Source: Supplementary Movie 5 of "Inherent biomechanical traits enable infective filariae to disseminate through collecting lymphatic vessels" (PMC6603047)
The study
The authors inject fluorescently labelled infective third-stage (L3) larvae of the nematode Litomosoides sigmodontis into the ear skin of anaesthetised female BALB/c mice and film them in the living tissue, to learn how they move through the dermis and how they may leave the skin.

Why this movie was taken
It belongs to the intravital description of larval behaviour in the dorsal ear dermis. Ventral skin and cartilage were detached to expose the dorsal dermis, which was covered with fluid and viewed from above under a fluorescence stereomicroscope. Larvae are labelled with TRITC (red). The first frame also shows tissue staining in green, probably collagen IV (basement membranes); Lyve1 (lymphatic capillaries) was the other stain used, and the text does not say which this is. The last frame shows only the red channel. Single field; no genetic change or drug comparison is described. The printed clock runs from 0 to about 8 min 52 s over 426 frames, about 1.25 s apart on average. Scale bar 250 µm.

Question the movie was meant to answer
How do individual larvae move in the surgically exposed ear skin over several minutes, and does their position change, including in depth?

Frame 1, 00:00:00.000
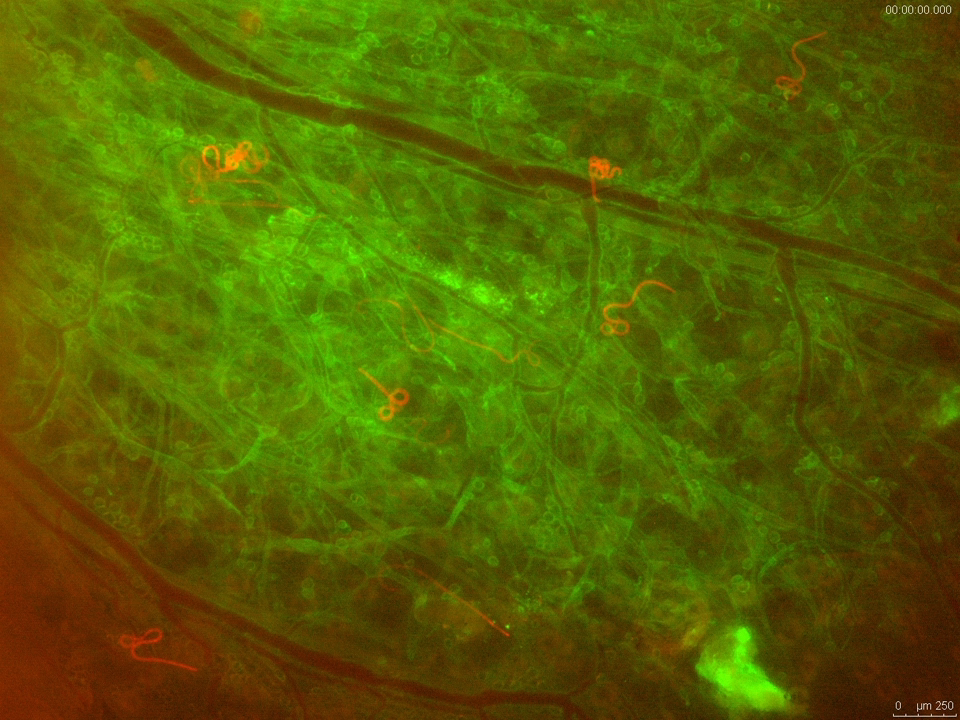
The system is living mouse ear dermis carrying infective L3 larvae of *Litomosoides sigmodontis*, which in natural infection must cross the skin and, from other work, enter lymphatics on their way to the pleural cavity (PMC5438187). A nematode larva has only longitudinal body-wall muscle, which works against a pressurised body and elastic cuticle. Alternating dorsal and ventral contraction makes bends, and these become forward travel only when the tissue offers something to push against.

The counterstain outlines fibres, vessel walls and clusters of small round cells, probably adipocytes, each wrapped in basement membrane. That breadth fits collagen IV better than Lyve1, which should mark mainly lymphatics. Large branching vessels stand out as dark tubes, probably because blood absorbs light.

At least ten TRITC-labelled larvae are scattered through the field, some so faint that the counterstain almost hides them. Several are knotted or looped at one end with the other extended, and one is nearly straight with a faint hooked end. One coil lies across the main vessel near a branch, spreading beyond its wall, so it probably lies over it rather than inside. Crisp and blurred bodies coexist, suggesting larvae at different depths. A single frame cannot show movement; the film will test whether this bending carries larvae through the dermis, sideways or in depth.

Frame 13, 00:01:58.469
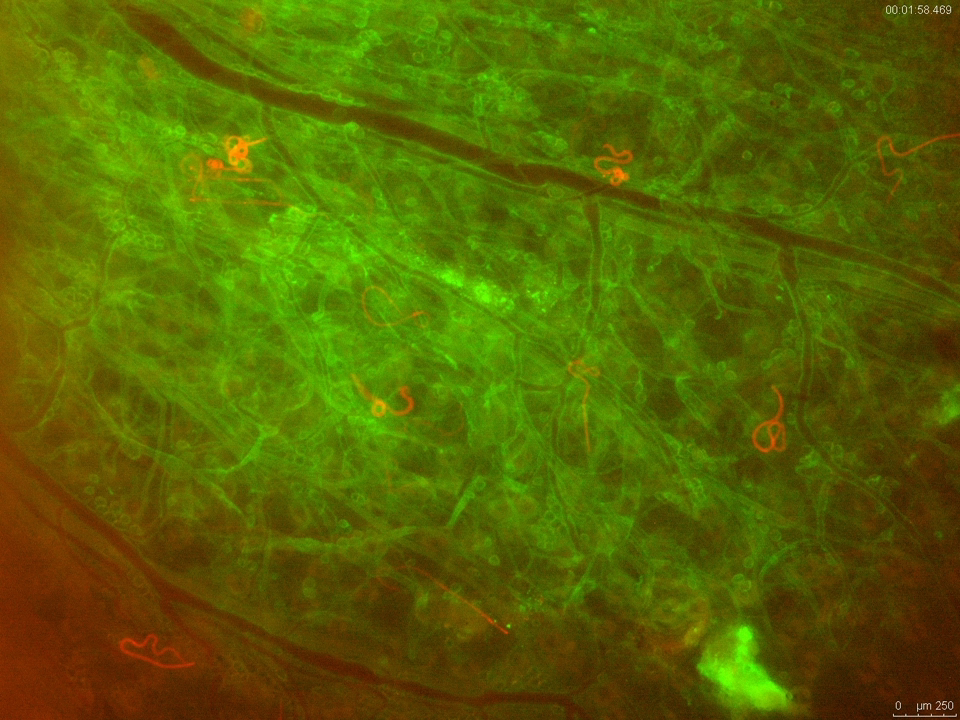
The larvae are active but split into travellers and stay-at-homes, so bending alone does not guarantee travel. Larvae near the main vessel show this best. One below it alternates between coiling and extending a straight end, and ends roughly 0.7 mm away, about 6 µm/s net. Another crosses the vessel near a branch, turns, and recrosses toward the field edge within two minutes. Its signal does not dim over the vessel, so this larva probably passes over the wall, perhaps in loose surface matrix or overlying fluid; the vessel neither blocks nor guides it. A further larva pushes into view at the lower field edge and withdraws.

By contrast, the coil on the main vessel and the lower-left larva keep reshaping almost in place, so they probably lack purchase or are tangled in fibres. A blurrier central larva shifts nearly 0.5 mm to a vessel junction, then stays largely extended there; entry into a vessel is not shown. The nearly straight, hooked body near the lower vessel stays still, so it may be an inactive larva or not a larva. No clear depth change is visible.

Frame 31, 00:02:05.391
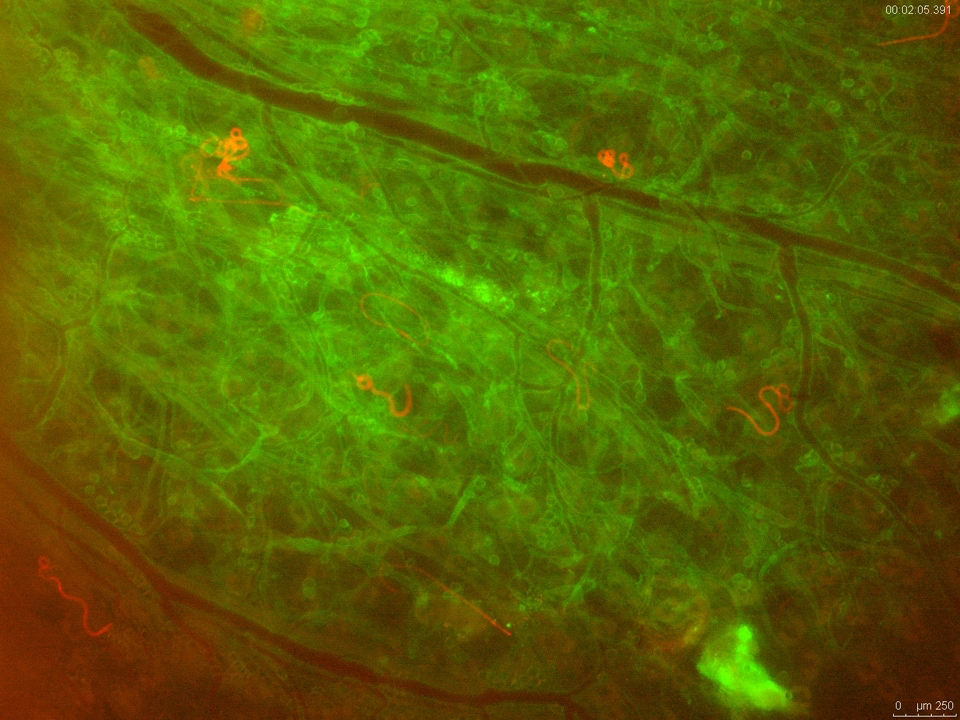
The larvae are fast but poorly directed, so hard crawling yields little net travel. Over seven seconds the right-hand larva extends one end, probably its head, swings it around, crosses the branch vessel, runs back along it and returns close to its start. The coiled end moves along rather than staying fixed, so it is not a lasting anchor. It covers roughly 1 mm of path, over 100 µm/s, for about 0.1 mm net. A net rate over minutes therefore greatly understates crawling speed; this looks like local searching, and the branch vessel does not hold the larva.

The lower-left larva now leaves its place: it stretches out as a chain of bends, moves over 0.5 mm toward the field edge in about four seconds, bunches, then re-extends with about 0.4 mm of that kept. A larva can thus switch between writhing and travelling, perhaps as it gains or loses grip. The main-vessel coil and upper-left tangle keep writhing in place, and the central larva flexes by its junction without visible entry. Larvae at the upper-right and lower edges slip out of the field sideways. Depth remains unresolved.

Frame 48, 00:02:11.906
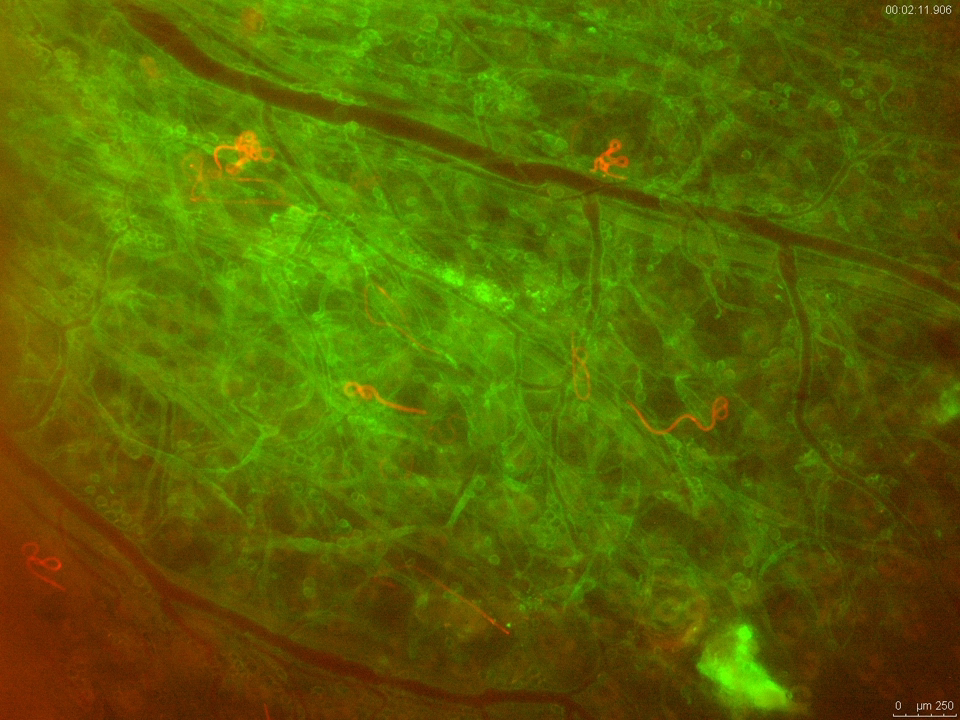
The larvae rebuild their bends so fast that each posture is gone within about half a second, and that vigorous muscle work buys very different amounts of travel. The right-hand larva unfolds, folds and re-extends, moving about 0.3 mm away from the branch vessel, much of it in the last second. The centre-left larva bends just as hard, but its knot appears on one side, then the other, then back, with almost no net shift. Power therefore seems less limiting than grip or consistent direction. The lower-left larva bunches nearer the field edge, while the upper-right larva writhes and leaves the field at its edge, so its loss need not mean a dive.

The central larva first sweeps loops across its junction, then holds one half obliquely outside any vessel outline for over four seconds while the other half bends. This argues against confinement in a lumen. The upper-left tangle also needs correcting: a bright larva writhes beside a faint angular outline that stays fixed, perhaps an inactive larva or label residue. Fainter larvae stay faint, so no depth change is evident.

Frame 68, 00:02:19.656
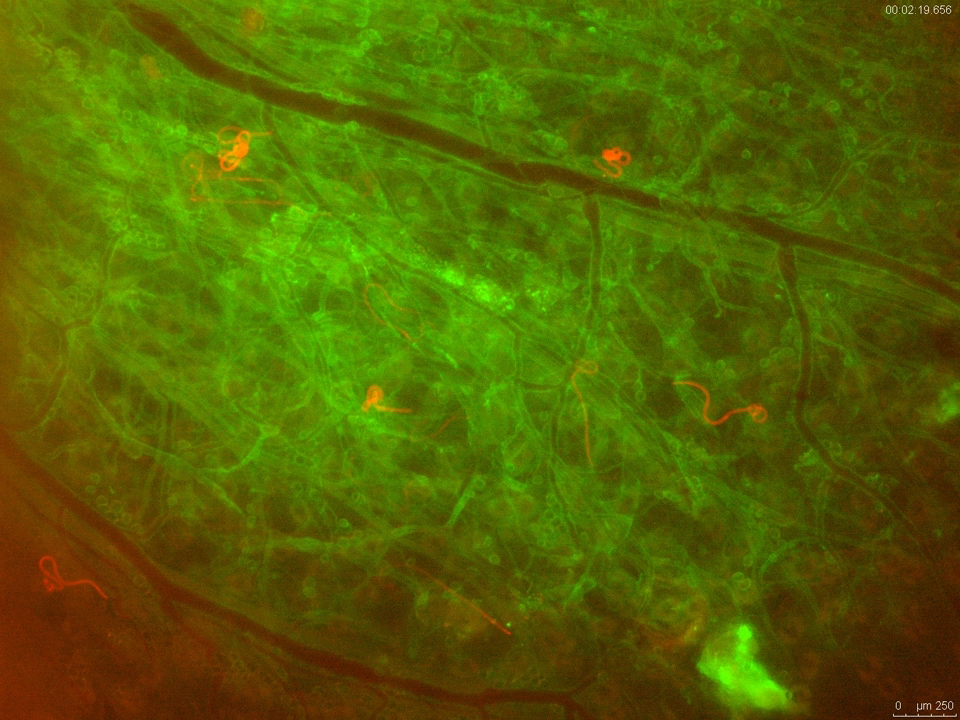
The larvae are still searching locally: each new heading is soon undone, so hard muscle work largely cancels out over eight seconds. The right-hand larva reaches toward the branch vessel with its straight end and its looped part follows; on touching the vessel's outline it folds, then extends away. It ends only about 0.15 mm nearer the vessel, so the retreat I noted was not a lasting direction. The lower-left larva also alternates coiling and stretching, giving back some of its shift toward the field edge.

The central larva keeps its looped part by the vessel junction while the rest reaches out in varying directions, up to about 0.4 mm. That part is probably loosely caught in matrix, but an unextended probing posture would look similar.

The vessel-side coil, centre-left larva and upper-left larva reshape with little net travel. A faint larva above the centre-left one also bends, so dim larvae, probably deeper, are active too. None clearly changes depth.

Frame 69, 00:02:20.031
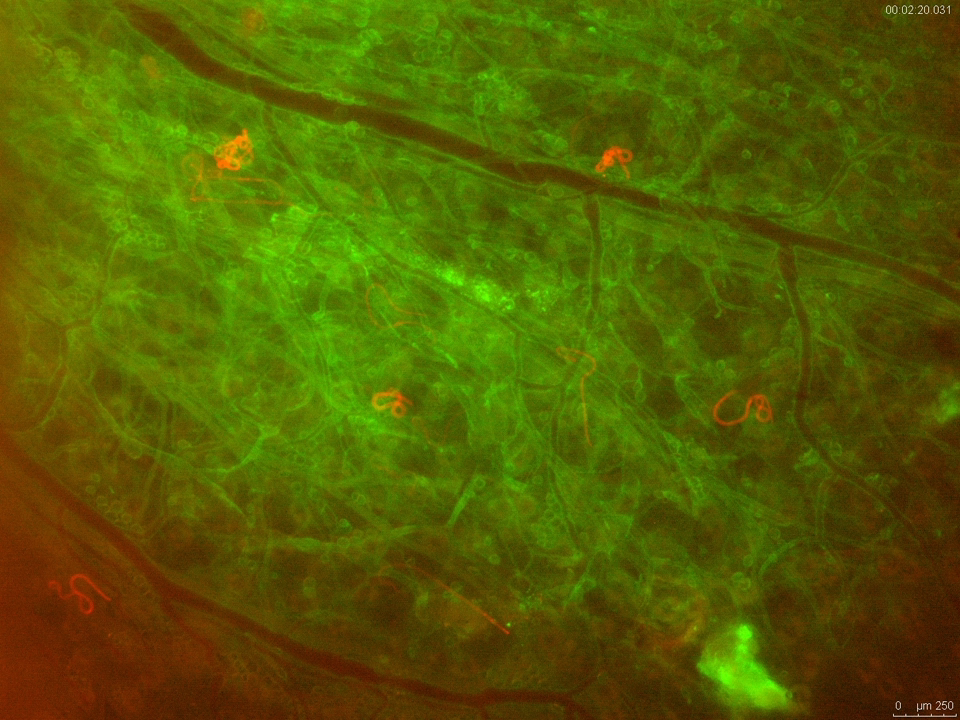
The larvae can rebuild their posture in under half a second, so the muscle acts fast even when the body goes nowhere. Within 0.375 s, the right-hand and centre-left larvae draw their extended ends back into curves and loops, undoing their reach while their coils barely shift. Probably one flank shortens as the opposite flank relaxes, with the pressurised, elastic cuticle helping restore the shape.

The lower-left larva turns from one loop plus a straight end into a chain of bends, yet its free end stays nearly in place: reshaping without travel. The central larva differs: its straight part slides lengthwise by nearly 0.1 mm toward the junction as its loop opens beyond it. That weakens my idea that the loop is caught; the body may be following its own path through loose matrix.

The straight lower body keeps both its line and its faint hooked end while every neighbour reshapes, which fits an inactive larva. Nothing changes clearly in depth.

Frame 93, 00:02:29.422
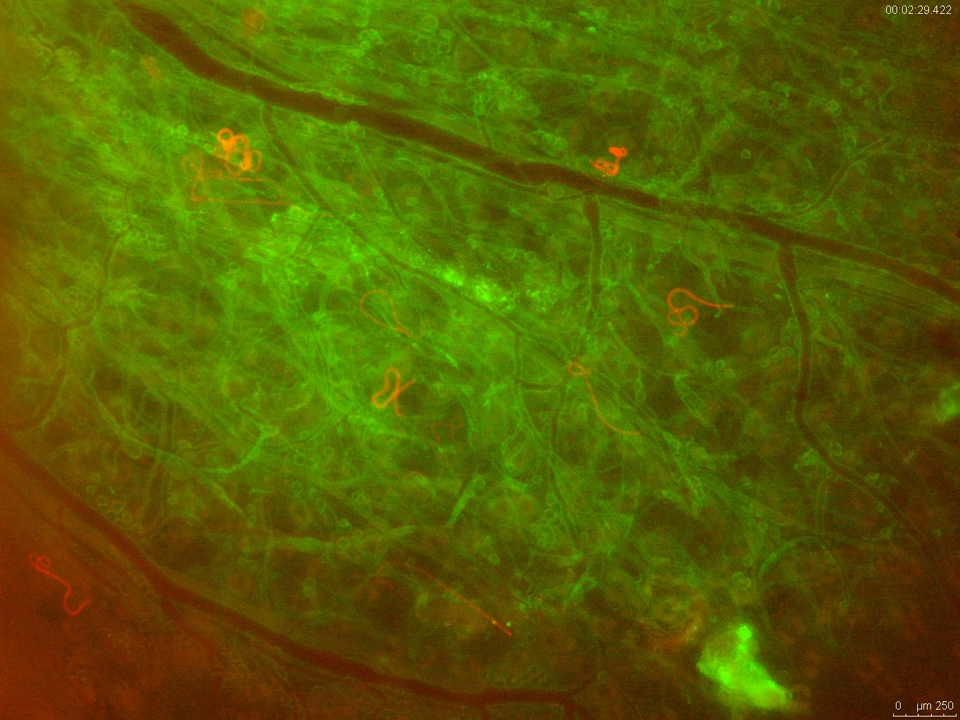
The right-hand larva turns local searching into a real run, changing its gait as it does so. It balls up, shoots out an almost straight body, travels as a chain of broad bends, and draws its loop up behind, covering about 0.4 mm in little over two seconds, near 200 µm/s. It then reaches its straight end almost to the main vessel with the loop trailing. The run probably works because several bends press on surrounding matrix at once, whereas a coil mostly pushes against itself. Near the vessel it folds and swings its free end aside without crossing, gaining little more in the next four seconds; whether the wall deflected it is unclear.

The central larva's loop stays at the junction while its free end swings from one side to the other, reviving the idea that the loop is loosely held. The lower-left larva stretches, coils and re-extends for under 0.1 mm net, and the other bright coils writhe in place. The straight body keeps its hooked end unchanged, and no larva shows a firm depth change.

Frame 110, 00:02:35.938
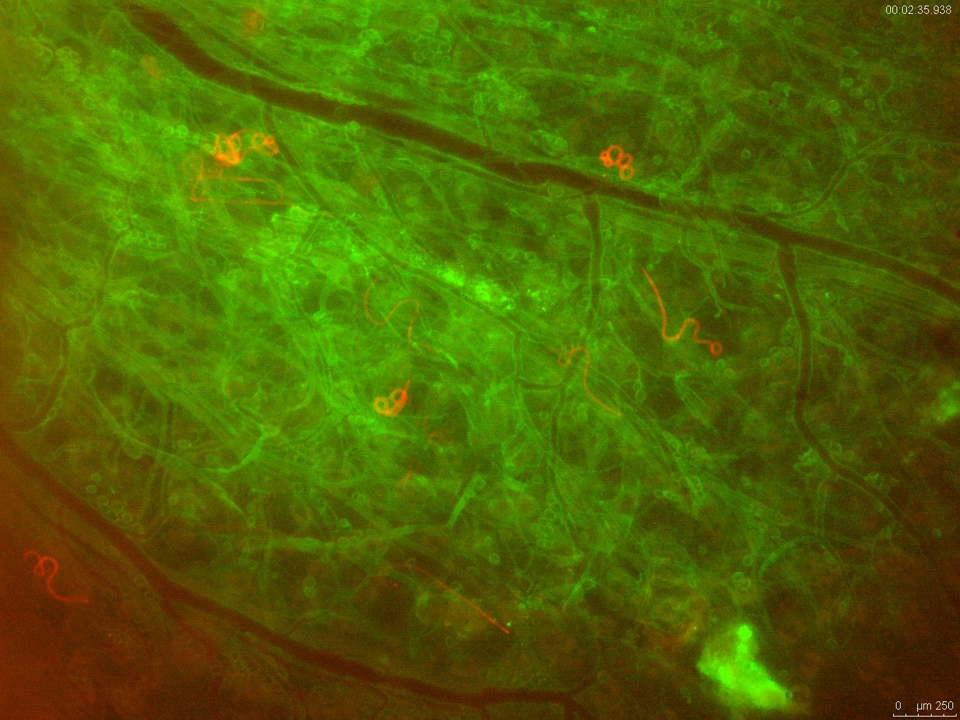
The larvae go back to probing without travelling, and the right-hand larva's run stops. Its looped part shifts by no more than about 0.2 mm, while its free end reaches toward the central larva, folds back, reaches that way again, then swings toward the main vessel. The two larvae's ends appear to meet or overlap briefly, with no clear reaction. It now holds a chain of bends yet has gained almost no ground, so my explanation of the run was too simple: the bends probably must also travel along the body in step and meet firm matrix.

The central larva shortens beside the junction, then re-extends along nearly the same line, which favours a loose path or hold in the matrix. The lower-left larva unrolls to about 0.5 mm, bunches within roughly a second and opens again in place.

The centre-left, upper-left and main-vessel larvae recoil locally. The dim larva bends but stays dim, giving no clear depth change.

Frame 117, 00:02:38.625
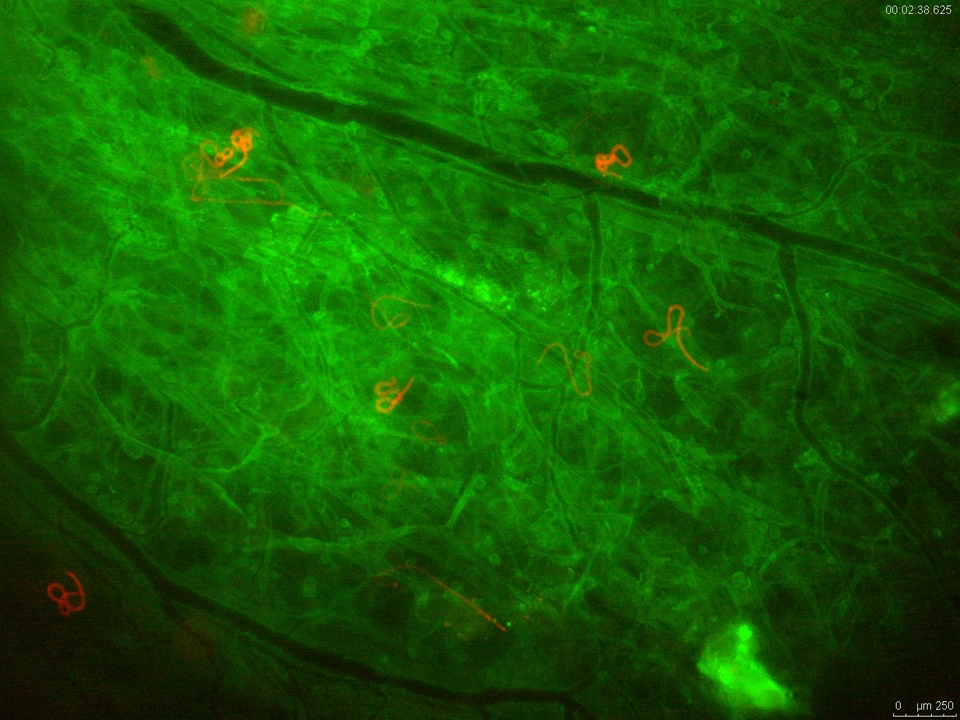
The larvae cycle between coiling and extending and return almost to where they began, because each extension is followed by a coil that takes back the reach. The centre-left larva opens, tightens, opens and tightens again about every 1.2 to 1.5 s, and the lower-left larva coils and extends less regularly; neither moves more than about 0.1 mm. Opposing muscle bands must be switching repeatedly. Whether a wave also travels along the body cannot be told, because a larva takes up a new posture between one view and the next; such a wave is what pushes *C. elegans* forward (PMC4277086).

The right-hand larva folds up and then extends in a new direction: one end had pointed toward the main vessel, and now an end points away from it, with its centre shifting only about 0.1 mm. Whether this is the same end is unclear. The central larva gathers at the junction and re-emerges on the opposite side, again favouring a loosely held loop.

A faint curled body below the centre-left larva, probably another deep larva, looks clearer only because background haze drops across the whole field at once, so it does not show a rise.

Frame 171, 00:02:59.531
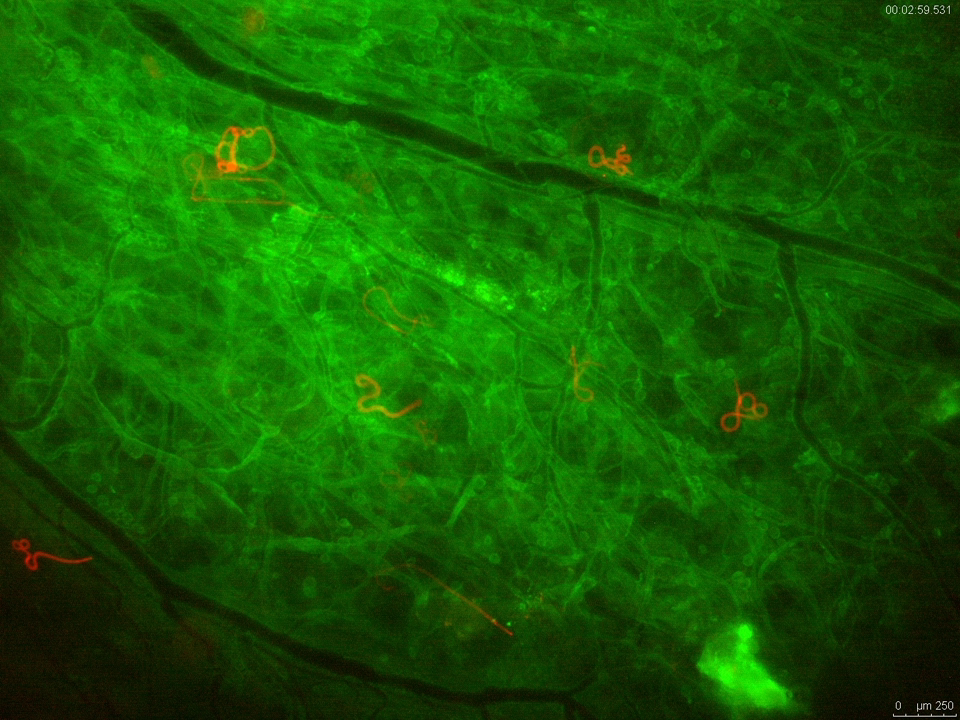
The right-hand larva travels again but turns back at the branch vessel, so a run can end in reversal as well as coiling. It reaches the vessel in about 14 seconds, mostly in two short pulls that bring its loop up behind its extended end, and that end crosses the outline. Over the next few seconds the loop stays near the vessel while the end is drawn back, swings along the near side and finally points back the way it came; the larva finishes coiled about 0.4 mm from its start. Contact with the wall could have triggered the turn, but earlier crossings show the vessel is no firm barrier, and spontaneous reversal is equally possible.

The lower-left larva swaps its coil from one end to the other, first reaching toward the field edge, then toward the vessel. Either end can therefore coil, which weakens my assumption that the straight end is the head.

The central larva extends along the same oblique line early and late, and between these reaches out on the opposite side, always gathering back near the junction; this again suggests loose hold or a compliant path. The upper-left larva opens a wide loop, and the others reshape locally. Dim larvae remain dim, so no depth change is evident.

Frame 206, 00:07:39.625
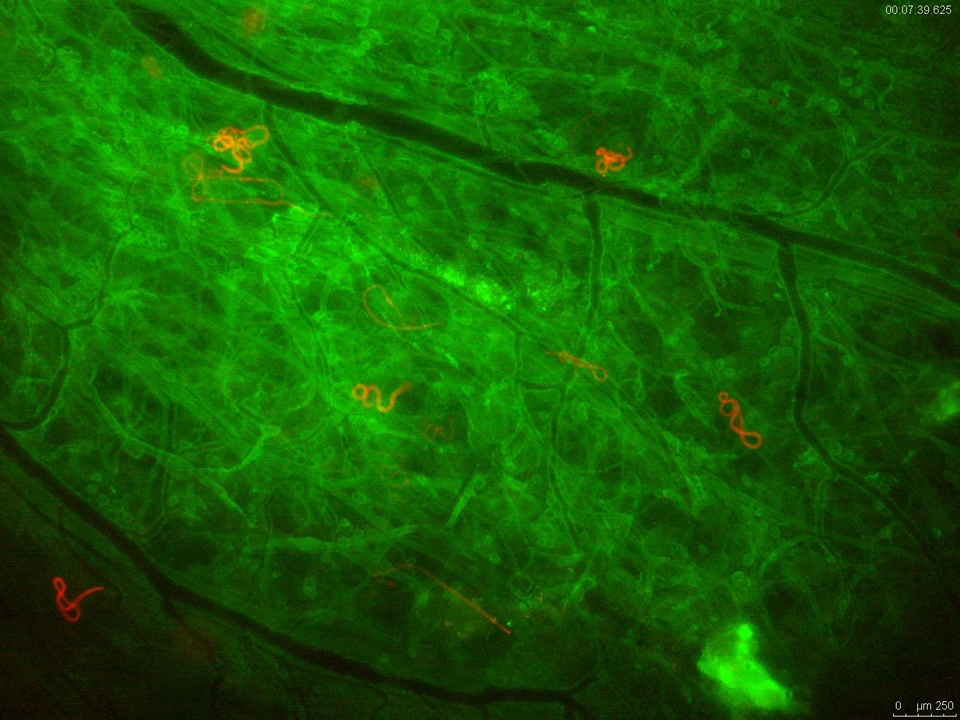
The larvae stay vigorous but resident: nearly five more minutes of bending leave every tracked larva close to where it began. The right-hand larva opens into a wide arc, reaches the branch vessel, stretches the other way, then folds within about 0.1 mm of its start. My early split into travellers and stay-at-homes therefore describes phases better than types of larva. The lower-left larva is no real exception: it pulls back about 0.2 mm from its reach toward the field edge within two seconds, to where it had been a few seconds before, and then writhes there.

The central larva extends to opposite sides of its junction and ends folded double there, strengthening the idea of a loose hold. The other bright larvae coil locally. Vessels and fibres do not shift measurably, so the larvae probably writhe in loose matrix or fluid that gives little purchase; local searching would look similar. In related work from this kind of preparation, about half of the injected larvae were still at the injection site after three hours (PMC6978462), so such residence is common.

Frames now come about ten seconds apart, so brief excursions may be missed. Dim larvae stay dim, giving no clear depth change.

